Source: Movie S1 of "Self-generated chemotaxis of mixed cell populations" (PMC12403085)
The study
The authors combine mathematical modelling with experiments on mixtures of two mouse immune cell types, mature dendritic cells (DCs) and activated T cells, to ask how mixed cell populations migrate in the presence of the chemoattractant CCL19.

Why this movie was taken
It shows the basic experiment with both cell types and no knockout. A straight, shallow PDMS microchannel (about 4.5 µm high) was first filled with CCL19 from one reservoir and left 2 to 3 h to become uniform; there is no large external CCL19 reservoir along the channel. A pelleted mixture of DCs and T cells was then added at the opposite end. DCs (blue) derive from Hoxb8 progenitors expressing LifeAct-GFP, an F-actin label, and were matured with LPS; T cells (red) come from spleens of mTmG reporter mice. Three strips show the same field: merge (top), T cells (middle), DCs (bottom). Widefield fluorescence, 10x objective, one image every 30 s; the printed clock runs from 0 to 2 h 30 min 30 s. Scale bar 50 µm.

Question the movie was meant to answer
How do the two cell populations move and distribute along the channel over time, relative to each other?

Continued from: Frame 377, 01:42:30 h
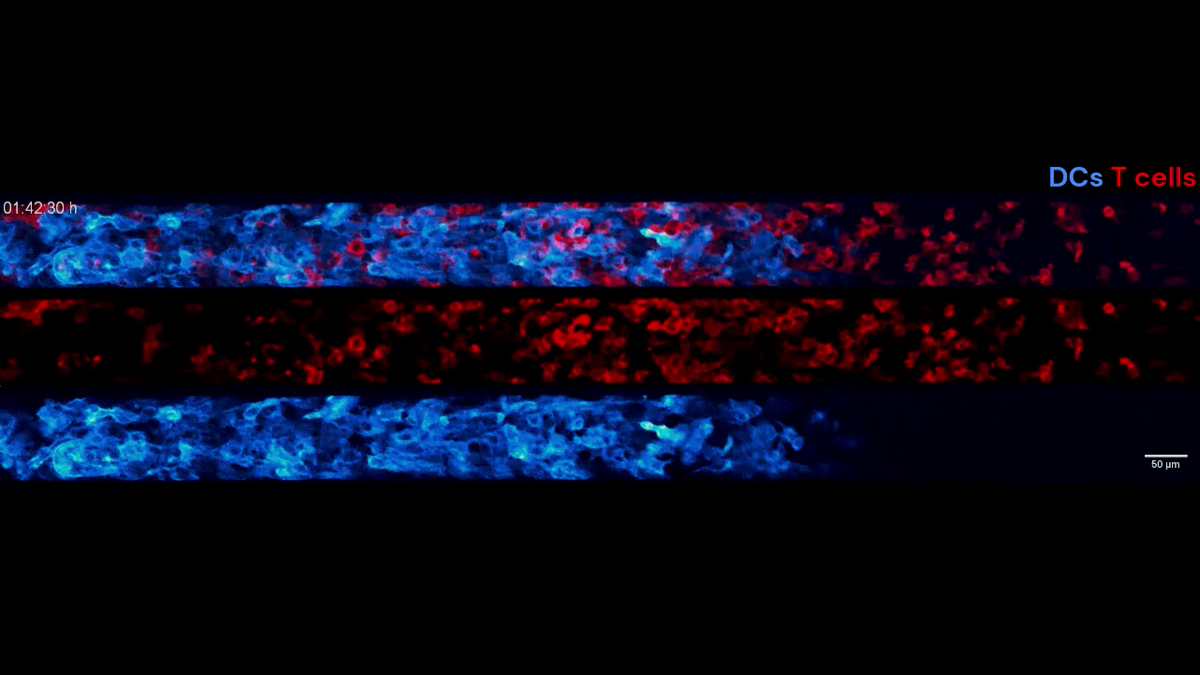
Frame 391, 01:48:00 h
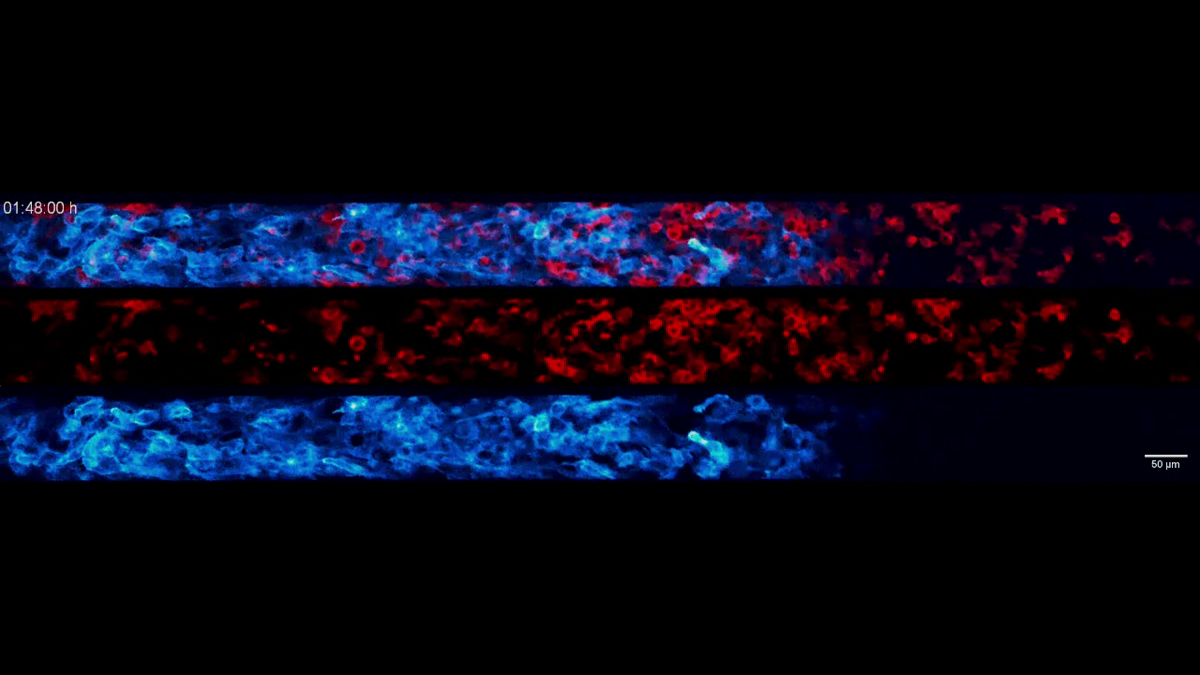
The leading DCs pause and then push forward again, while DCs inside the mass keep migrating. The main edge hardly moves until about 01:46:00, then advances, for a net gain of about 35-40 µm. Meanwhile the LifeAct-bright DC covers about 55 µm, still at roughly 10 µm/min. It bends toward one wall, drawing out a narrow, actin-rich rear as it passes a packed T-cell group. This repeated rear narrowing and body shift fits actomyosin contraction behind a confined, polarised front; its continued progress supports guidance reaching behind the edge, although it may also be following open space.

T cells stay crowded in the DC-poor space along the opposite wall and around the DC edge. The looser T cells roughly 90-270 µm ahead regroup with little net advance, so the DCs slightly close the distance to them. The T-cell lead is thus not growing steadily, as faster crawling alone might predict, but this interval is short.

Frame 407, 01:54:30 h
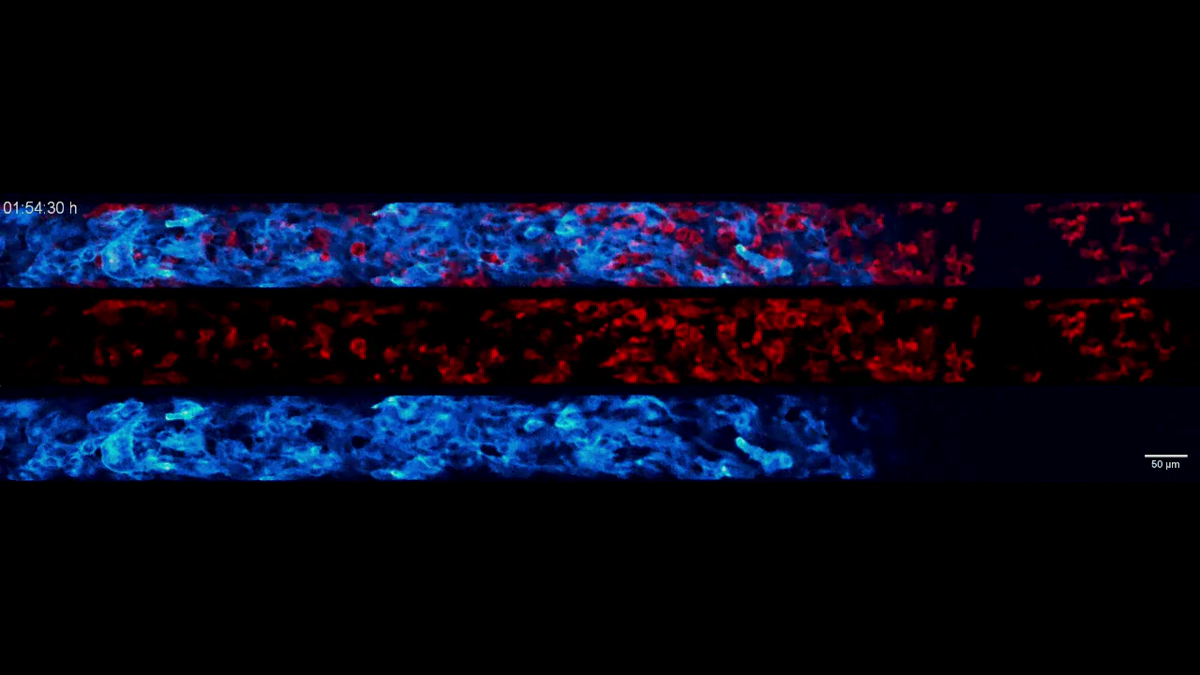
The DC front advances almost steadily through this interval, while the T cells ahead of it separate into near and far groups. The main DC edge gains about 45-50 µm in 6.5 min (roughly 7 µm/min), and the LifeAct-bright DC keeps pace at about 8 µm/min, stretching behind its broad front with its narrow, actin-rich rear intact. Most DCs further back advance more slowly, at about 3 µm/min, so the column is lengthening. The bright DC shows that fast, directed movement is possible behind the edge, but it does not speak for the bulk, where a shallower gradient, depleted CCL19 or crowding could hold cells back.

Beside it, two rounded T-lineage cells barely move while the packed T-cell group around them loosens, again favouring active crawling over flow.

T cells stay dense up to about 110 µm beyond the DC edge. From about 01:52:30 a nearly empty stretch of some 50 µm separates them from a loose group mostly 200-330 µm ahead. The T-cell lead I saw narrowing has thus been regained. Cells ahead still move both ways, and a few return 50 µm or more toward the DCs. A shared gradient could retain the near group, but uneven traffic could also split them.

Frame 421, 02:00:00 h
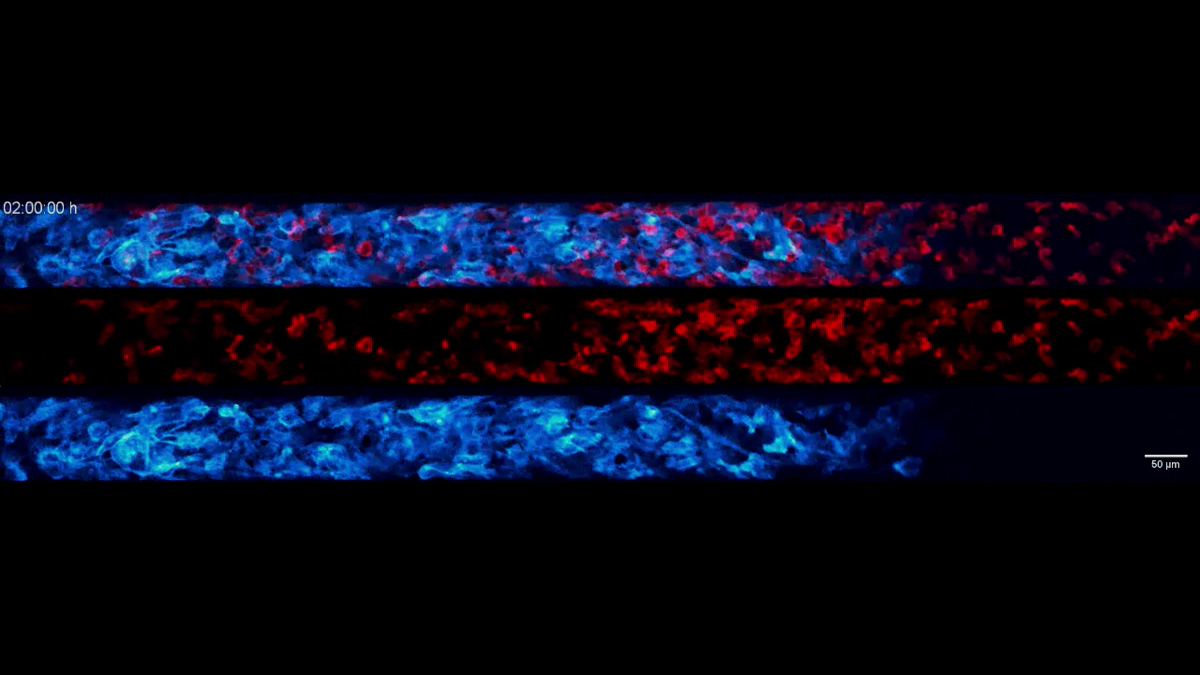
The outermost DCs keep advancing and pull away from the denser mass behind them. They gain about 45 µm in 5.5 min (roughly 8 µm/min), with one pushing ahead along a wall and leaving the edge ragged, while the densest part of the front gains little. DCs deeper in the mass move at about 4-6 µm/min, faster than before. The front of the LifeAct-bright DC gains only about 10 µm, while its narrow rear shortens and the cell becomes angular, so its matched pace with the edge did not last. Since other DCs keep moving, local obstruction by neighbours explains this stall at least as well as a weaker gradient behind the front. Nearby, an actin-containing strand roughly 100 µm long persists from about 01:58:00, probably a DC's trailing process stretched between packed cells, though it could be more than one cell.

T cells enter the empty stretch within about two minutes, so the near and far groups were passing traffic, not separate populations. Paths ahead of the edge now run forward and backward about equally often, as expected of cells roaming without a clear cue. T cells remain densest among the front DCs, then thin out ahead to the field's limit, over 300 µm away: loose co-migration with a dispersed vanguard.

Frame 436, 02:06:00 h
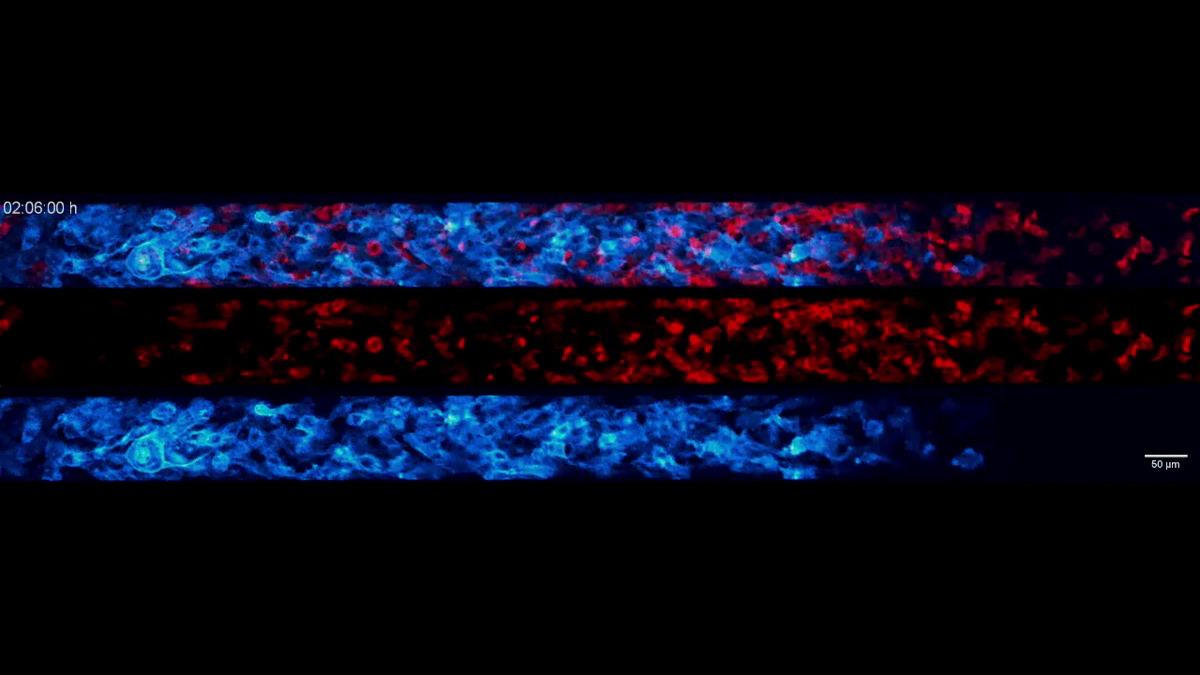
The leading DC is now outrunning the cohort. Along the wall, it advances about 70 µm in 6 min (roughly 12 µm/min) as a compact, reshaping cell, while the main DC edge shows no clear gain. A stretch of several tens of micrometres, holding T cells and only faint LifeAct signal, opens between them. Earlier scouts stalled or turned back, so this persistence is a counterexample to my view that DCs lose direction once ahead of the edge. The scout may be depleting CCL19 itself, or simply keeping its polarity along the wall.

T cells gather into a cross-channel group around the scout by 02:01:00 and advance with it until about 02:04:30, then loosen, some passing ahead. That fits a local shared cue, but converging traffic could look the same.

The LifeAct-bright DC creeps about 20 µm and spreads forward, so its stall was partial. A large DC with a cortical actin rim near the loading end also moves about 20 µm, so the rear is still following, slowly.

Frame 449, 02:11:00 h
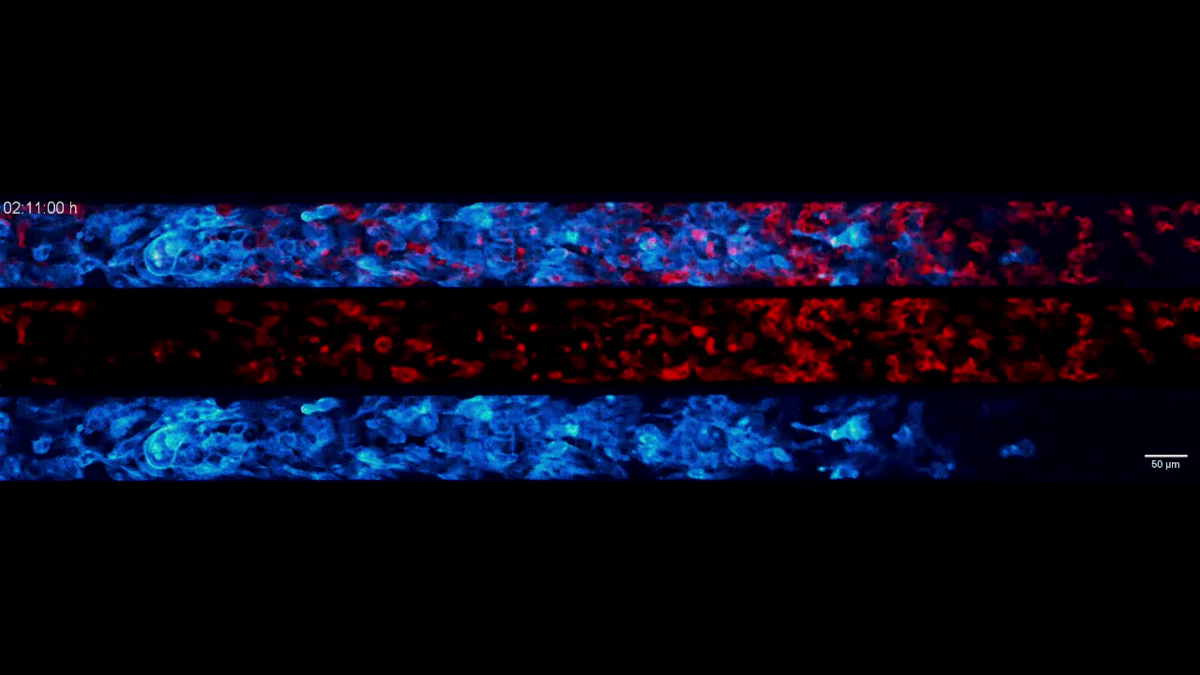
The DC cohort is stretching out again: its leading cells crawl faster than the bulk, and T cells fill the space between. The scout persists, gaining about 55 µm in 5 min (11 µm/min), and dim DCs advance behind it, so it is now drawing further from the bulk but not clearly from its followers. Its sustained direction further weakens my idea that scouts lose guidance.

The LifeAct-bright DC near the front, probably the one I followed, recovers to about 9 µm/min. Its actin-rich rear pulls forward while a process nearly 50 µm long trails between packed T cells, suggesting delayed detachment or entanglement with neighbours.

Within the DC mass, three rounded T cells move about 25 µm forward together, keeping their spacing. Neighbouring DCs may be carrying or pushing them, so passive transport could contribute to T-cell co-migration alongside crawling. T cells remain densest around the front DCs and extend beyond the scout, without forming a lasting separate front.

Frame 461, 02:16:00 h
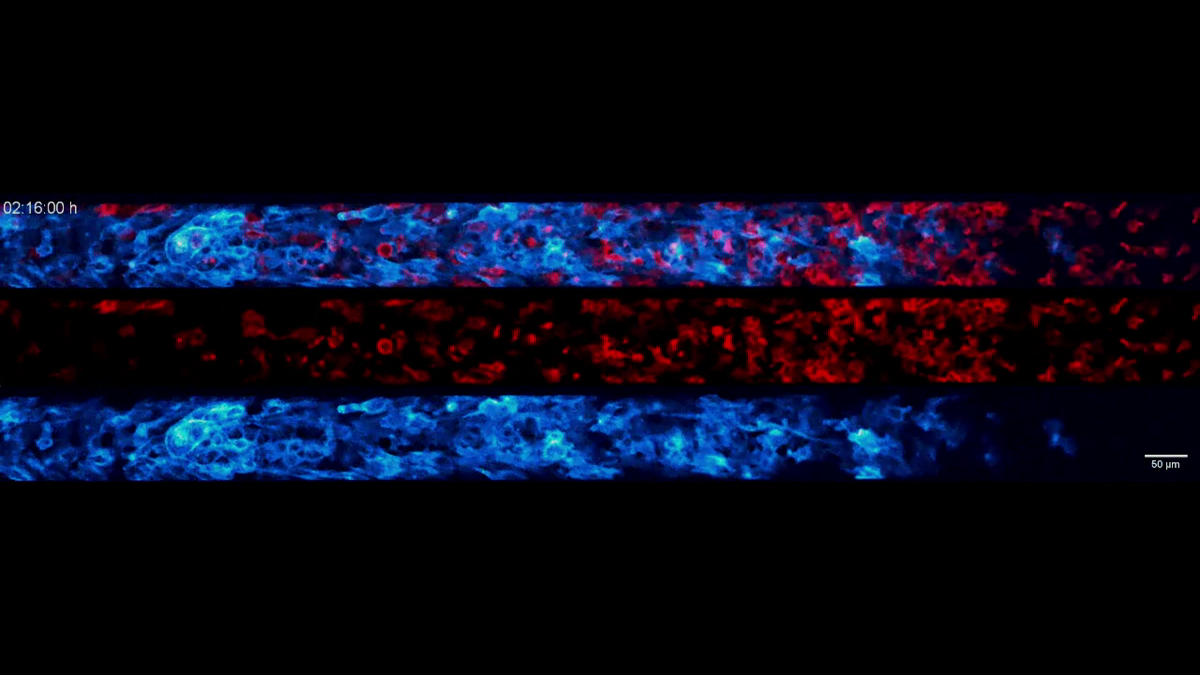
The scout's run is ending, which lets the DCs behind it begin to close in. The scout gains about 50 µm in 5 min but decelerates from nearly 20 to about 5 µm/min as it leaves the wall and repeatedly changes shape. It still gains more than the 30-40 µm covered by leading DCs behind it, so the gap starts to shrink only near the end. Weaker guidance far ahead of the main CCL19 sink, or loss of wall contact, could explain the slowing. The LifeAct-bright DC advances only about 15-25 µm: it draws in its long trailing process by about 02:14:30, then becomes compact, so rear detachment did not restore speed.

T cells pack the space between this DC and the scout. Their straight limit is probably an imaging artefact, so I would not read it as a front. Near the loading end, a file of T cells runs forward along one wall, covering about 80 µm in 4 min (20 µm/min) past much slower DCs. Fast crawling therefore probably contributes to the spread of T cells ahead. One rounded T cell deep in the mass stays put, so DCs do not generally carry T cells along.

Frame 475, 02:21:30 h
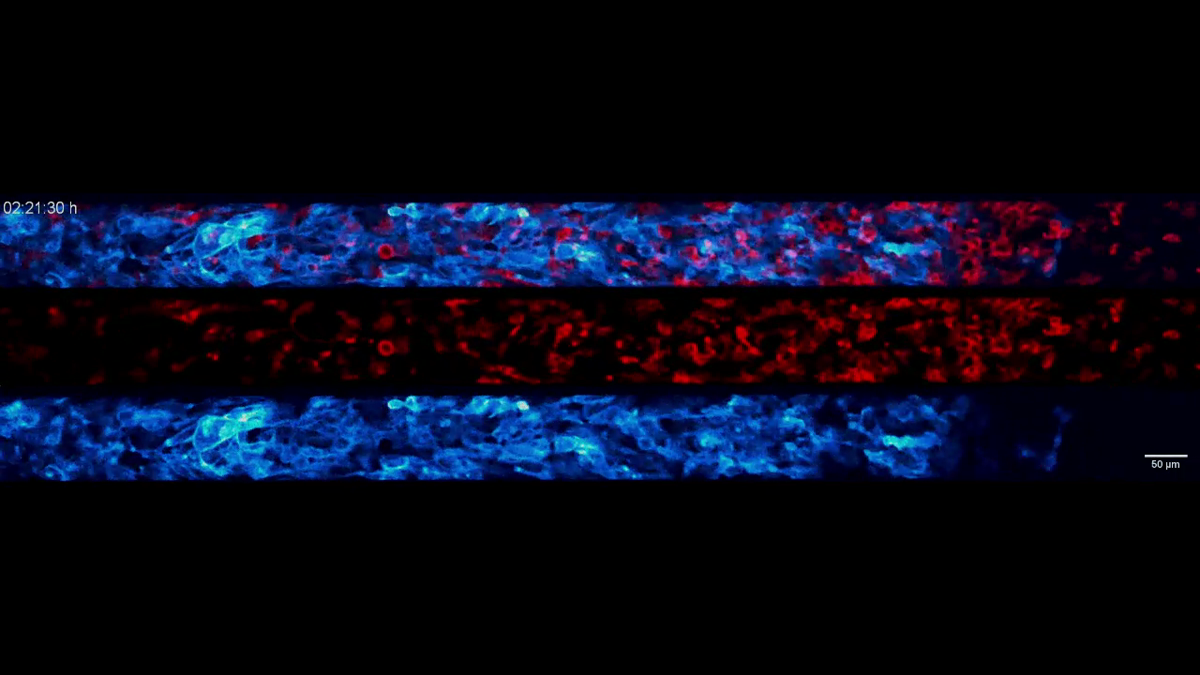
The DC column is closing on its scout, which has now stopped. The scout makes essentially no net headway in 5.5 min and stretches across the channel, so it is still active but no longer travelling forward. The LifeAct-bright DC behind it recovers, gaining about 45 µm (roughly 8 µm/min), fastest before 02:19:00, and elongates again after its compact pause. Its earlier slowdown was thus temporary. A scout that stalls while followers advance fits weaker guidance ahead of the main CCL19 sink, so its long run only delayed the behaviour seen in earlier scouts. Loss of wall contact or T cells in its path could also explain it.

T cells fill the space up to the stalled scout and become sparse beyond it, again travelling loosely with the DCs, although a shared cue and congestion remain indistinguishable. Near the loading end, the large actin-rimmed DC moves about 25-30 µm, while the rounded T cell deeper in the mass stays put as DCs pass, further evidence against bulk flow.

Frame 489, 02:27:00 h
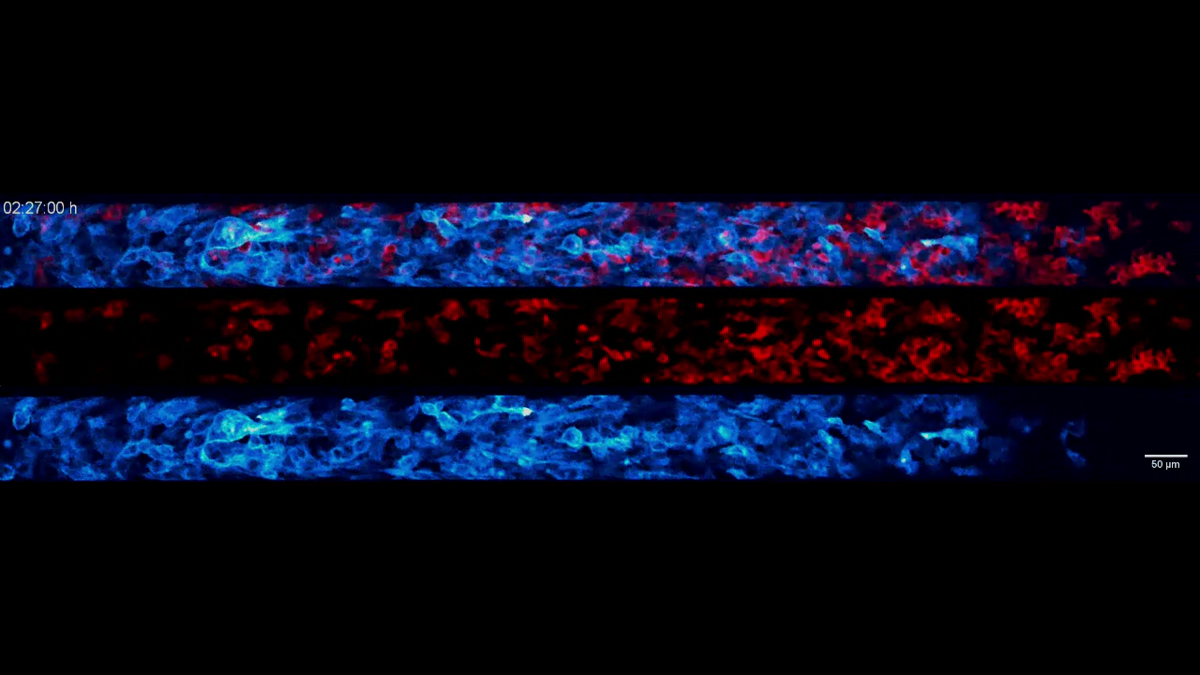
The DC column keeps closing on its scout, and T cells again spill out ahead of both. The LifeAct-bright DC crawls steadily, gaining about 40 µm in 5.5 min (7 µm/min) with its narrow, actin-rich rear intact and its front broad. A DC deeper in the mass, along one wall, covers about 30 µm. The scout gains only some 15-20 µm, mostly after 02:25:00, once its curved, cross-channel shape begins to shorten. Persistent polarity behind and hesitant reshaping ahead still fit guidance near the CCL19 sink, but T-cell traffic could also slow the scout. The DC edge looks straight but steps forward with the cells. The dense front is therefore really advancing, although imaging probably squares off its outline.

T cells, sparse beyond the scout earlier, form a loose group about 50-110 µm ahead of it by 02:26:30. The stalled scout therefore did not contain them, which weakens congestion as the reason they had stayed behind it. The large rounded T cell deep in the mass stays put, again arguing against bulk flow.

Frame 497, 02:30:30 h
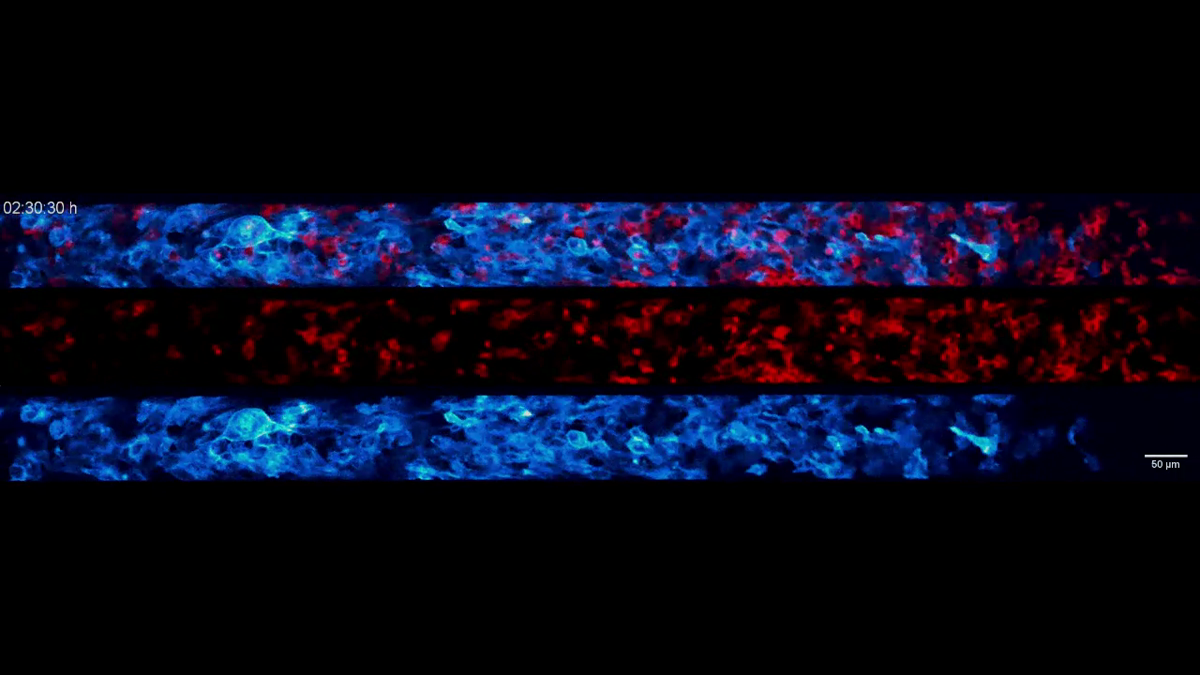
The DC column is still closing on its scout as the movie ends, with T cells clustered around the front and leaking ahead. The LifeAct-bright DC draws its rear forward about 35 µm in 3.5 min while its front gains about 20 µm, so it shortens, narrows and angles across the channel, as expected if rear contraction outpaces protrusion. The scout reshapes its curve but barely progresses, again fitting weak guidance ahead of the main sink. The actin-rimmed DC near the loading end still moves some 15-20 µm.

The T-cell group ahead of the scout breaks into scattered cells, some near the field's limit: transient traffic again. Overall, T cells co-migrate loosely, densest among the front DCs, sparse behind, with a dispersed vanguard that has wandered both ways. Behind the DC edge most T cells have moved forward; just ahead of it that bias has been weak. This pattern fits a shared, DC-shaped CCL19 gradient better than crowding pushing T cells outward, but showing that it depends on CCL19 sensing needs CCR7-deficient cells or CCL19 measurements.

